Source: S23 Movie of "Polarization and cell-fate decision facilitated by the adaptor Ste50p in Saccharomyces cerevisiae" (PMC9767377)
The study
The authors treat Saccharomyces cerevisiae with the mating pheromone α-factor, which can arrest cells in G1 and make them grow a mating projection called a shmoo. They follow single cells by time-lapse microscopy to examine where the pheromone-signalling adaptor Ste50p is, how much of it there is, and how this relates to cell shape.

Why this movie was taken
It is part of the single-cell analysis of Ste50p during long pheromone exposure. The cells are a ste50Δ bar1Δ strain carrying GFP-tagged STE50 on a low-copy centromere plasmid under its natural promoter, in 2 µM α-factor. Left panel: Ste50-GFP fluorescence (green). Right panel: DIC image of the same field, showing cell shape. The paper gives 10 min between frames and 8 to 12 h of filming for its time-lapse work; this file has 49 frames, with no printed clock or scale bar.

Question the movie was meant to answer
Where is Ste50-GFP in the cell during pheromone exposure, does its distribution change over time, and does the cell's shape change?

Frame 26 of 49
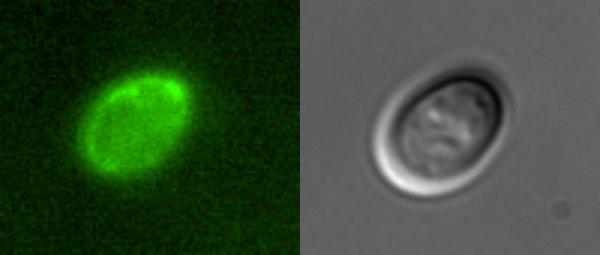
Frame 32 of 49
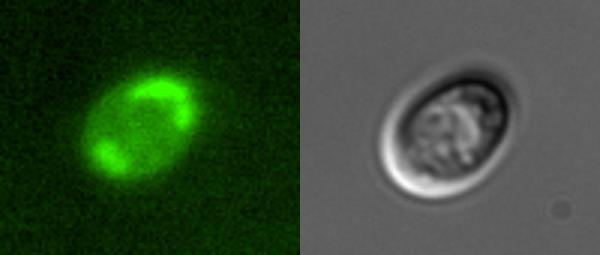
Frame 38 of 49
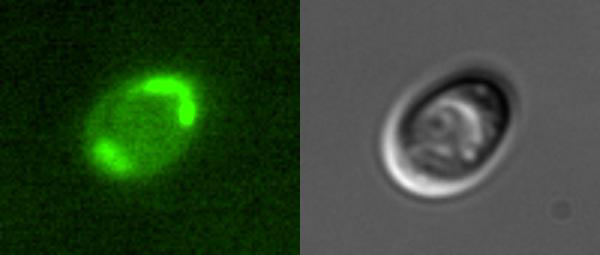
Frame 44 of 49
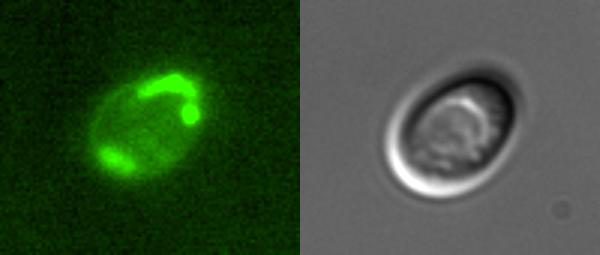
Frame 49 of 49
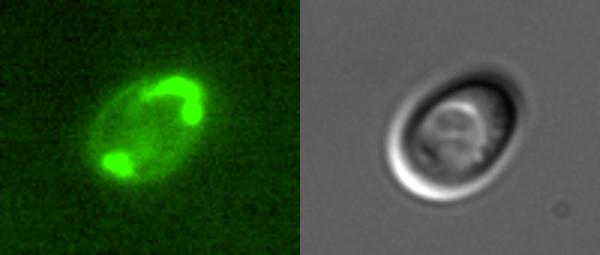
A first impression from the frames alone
Ste50-GFP settles into two lasting pools at opposite cell ends, with no outgrowth at either. Frames: a thin arc appears at the end opposite the main cap in frame 27, is an obvious pool by frame 28, and both pools persist to frame 49, over 200 min at the stated interval. Neither removes the other: the smaller one even becomes brighter and more compact at the end. The outline stays oval and unbudded. Established: competing Cdc42 clusters in budding yeast normally resolve to one within minutes, and a lasting polarity site usually directs growth. Inference: either two polarity sites coexist uncoupled from growth, or these are not polarity sites but assemblies, such as condensates, aggregates or a structure beside a large organelle. Simple coarsening also predicts that the smaller pool shrinks, and it does not.

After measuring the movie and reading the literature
Two protein pools appear as cell interior stills
In one pheromone-treated yeast cell, Ste50-GFP gathers at both ends in the same hour that a large round structure appears in the middle and movement inside the cell nearly stops, which makes the late pools weak evidence for two competing growth sites; what caused them was not tested.

Nothing here tests cause: there is no vacuole marker, viability dye, free-GFP control or z-stack, and the full pattern rests on one cell.

In that cell the two pools are real. Ste50-GFP at the south-west end rises above its earlier range at frame 27, to 1.4 times the centre at frame 28 and about 2.4 times by frame 40. The north-east cap grows from frame 23 to 2.8 times. Both last to frame 49, and the DIC outline shows no outgrowth. GFP is clipped from frame 25, so ratios are minima and the pools cannot be ranked.

The DIC panel adds context. Before frame 27 the interior rearranges between frames, with a mean texture correlation of 0.19. From frames 33 to 41 it is 0.93-0.97. A slow drift continues, so the interior is nearly still rather than wholly frozen. A large round boundary emerges from frame 29, and the concave face of the north-east pool lies just outside it. That pool is about a fifth of the cell length deep, unlike a thin cortical patch.

Sustained stillness was not found in 7 of 8 comparison cells; the eighth, the S24 daughter, was ambiguous. Lasting two-ended pools appeared in neither of the two other movies where GFP could be judged. In the S24 mother both ends brightened for two frames as a large round organelle came into view, but that was judged by eye, beside a bright neighbour, in a moving cell, and may reflect focus.

My reading, about 50% likely, is that a central compartment, probably the vacuole, displaced Ste50-containing cytoplasm in an unhealthy or dormant-like cell. Evidence against it is substantial: the flanks stay dim, no boundary was measured beside the south-west pool, and the north-east cap begins before the stillness. A stress-induced Ste50 assembly is the main rival (25%). Coexisting polarity sites (15%) fit the early cap better than the late pools. Starvation is known to enlarge vacuoles and restrict movement in yeast, energy loss to arrest organelles and assemble proteins, and polarity sites to coexist in large cells.

The source pictures both pools at 300 and 400 min in Fig 5E, yet says the clusters coalesced into a focused front. Elsewhere it treats absent DIC movement as a mark of dead cells. The supported conclusion is narrow: the late frames of this one movie are weak evidence about polarity competition. Whether the cell was dying, dormant or merely slow is unknown.

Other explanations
(a) Stress-induced Ste50 assembly in a stiffened cytoplasm, about 0.25. For: bead, late compaction, dim flanks, fixed positions. Against: NE shape follows the central boundary. Untested: FRAP, Ste50 mutants, free GFP. (b) Two true polarity sites coexisting without growth, about 0.15. For: early cortical cap f23-26 precedes stasis; Ste50 marks polarity sites in the source; coexistence is known in large yeast cells. Against: deep late pools in a nearly still cell. Untested: Cdc42-GTP, Bem1 or Spa2 marker. An early cap followed by trapping combines (a) or the leading reading with (b). (c) Optical cause, about 0.1: saturation damages brightness comparisons; a focus shift could make the boundary appear, though the DIC outline is stable; one shell cut twice by the light sheet is not excluded without z-stacks. Repeated frames are excluded. Phototoxicity, pheromone or starvation as cause of stasis: all untested.

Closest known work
Nearest opened: PMC4811765 (passages): glucose-starved yeast restrict macromolecular movement, vacuole/cell volume rises 0.25 to 0.40 and cytoplasmic space falls about 30%. Same pairing of less movement and larger vacuole; differs in acute starvation, no pheromone, no Ste50. PMC4850707 (opened, passages): energy depletion acidifies cytoplasm, arrests organelles and assembles proteins; different trigger and proteins. PMC8116050 (opened, passages): two or more polarity sites coexist in large yeast cells or with more polarity protein; those cells bud at several sites, this one does not grow. PMC9767377 (source, opened): same cell, read as stabilised polarity patches. Only search openings seen: PMC4728132 (Cdc42 clusters normally resolve to one) and PMC6010521 (pheromone-derived peptide kills arrested cells). Left as new: one uncontrolled cell in which Ste50-GFP pools coincide with such a change.

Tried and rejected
Repeated frames; cell growth from GFP mask; ranking late pool brightness (clipped). The large-core motion comparison gave high values for S22 right (0.72-0.92) and S24 daughter (0.80-0.95); with corrected centres and smaller cores S22 right fell to about 0.1 and S24 daughter to 0.47-0.82, so part of that signal was cell edge. The metric also swings in live S23 (0.5-0.6 in f9-16). S15 left reached 0.54-0.58 late. A search for death with cytoplasmic redistribution found no direct match. S24's two-ended frames were judged by eye only.

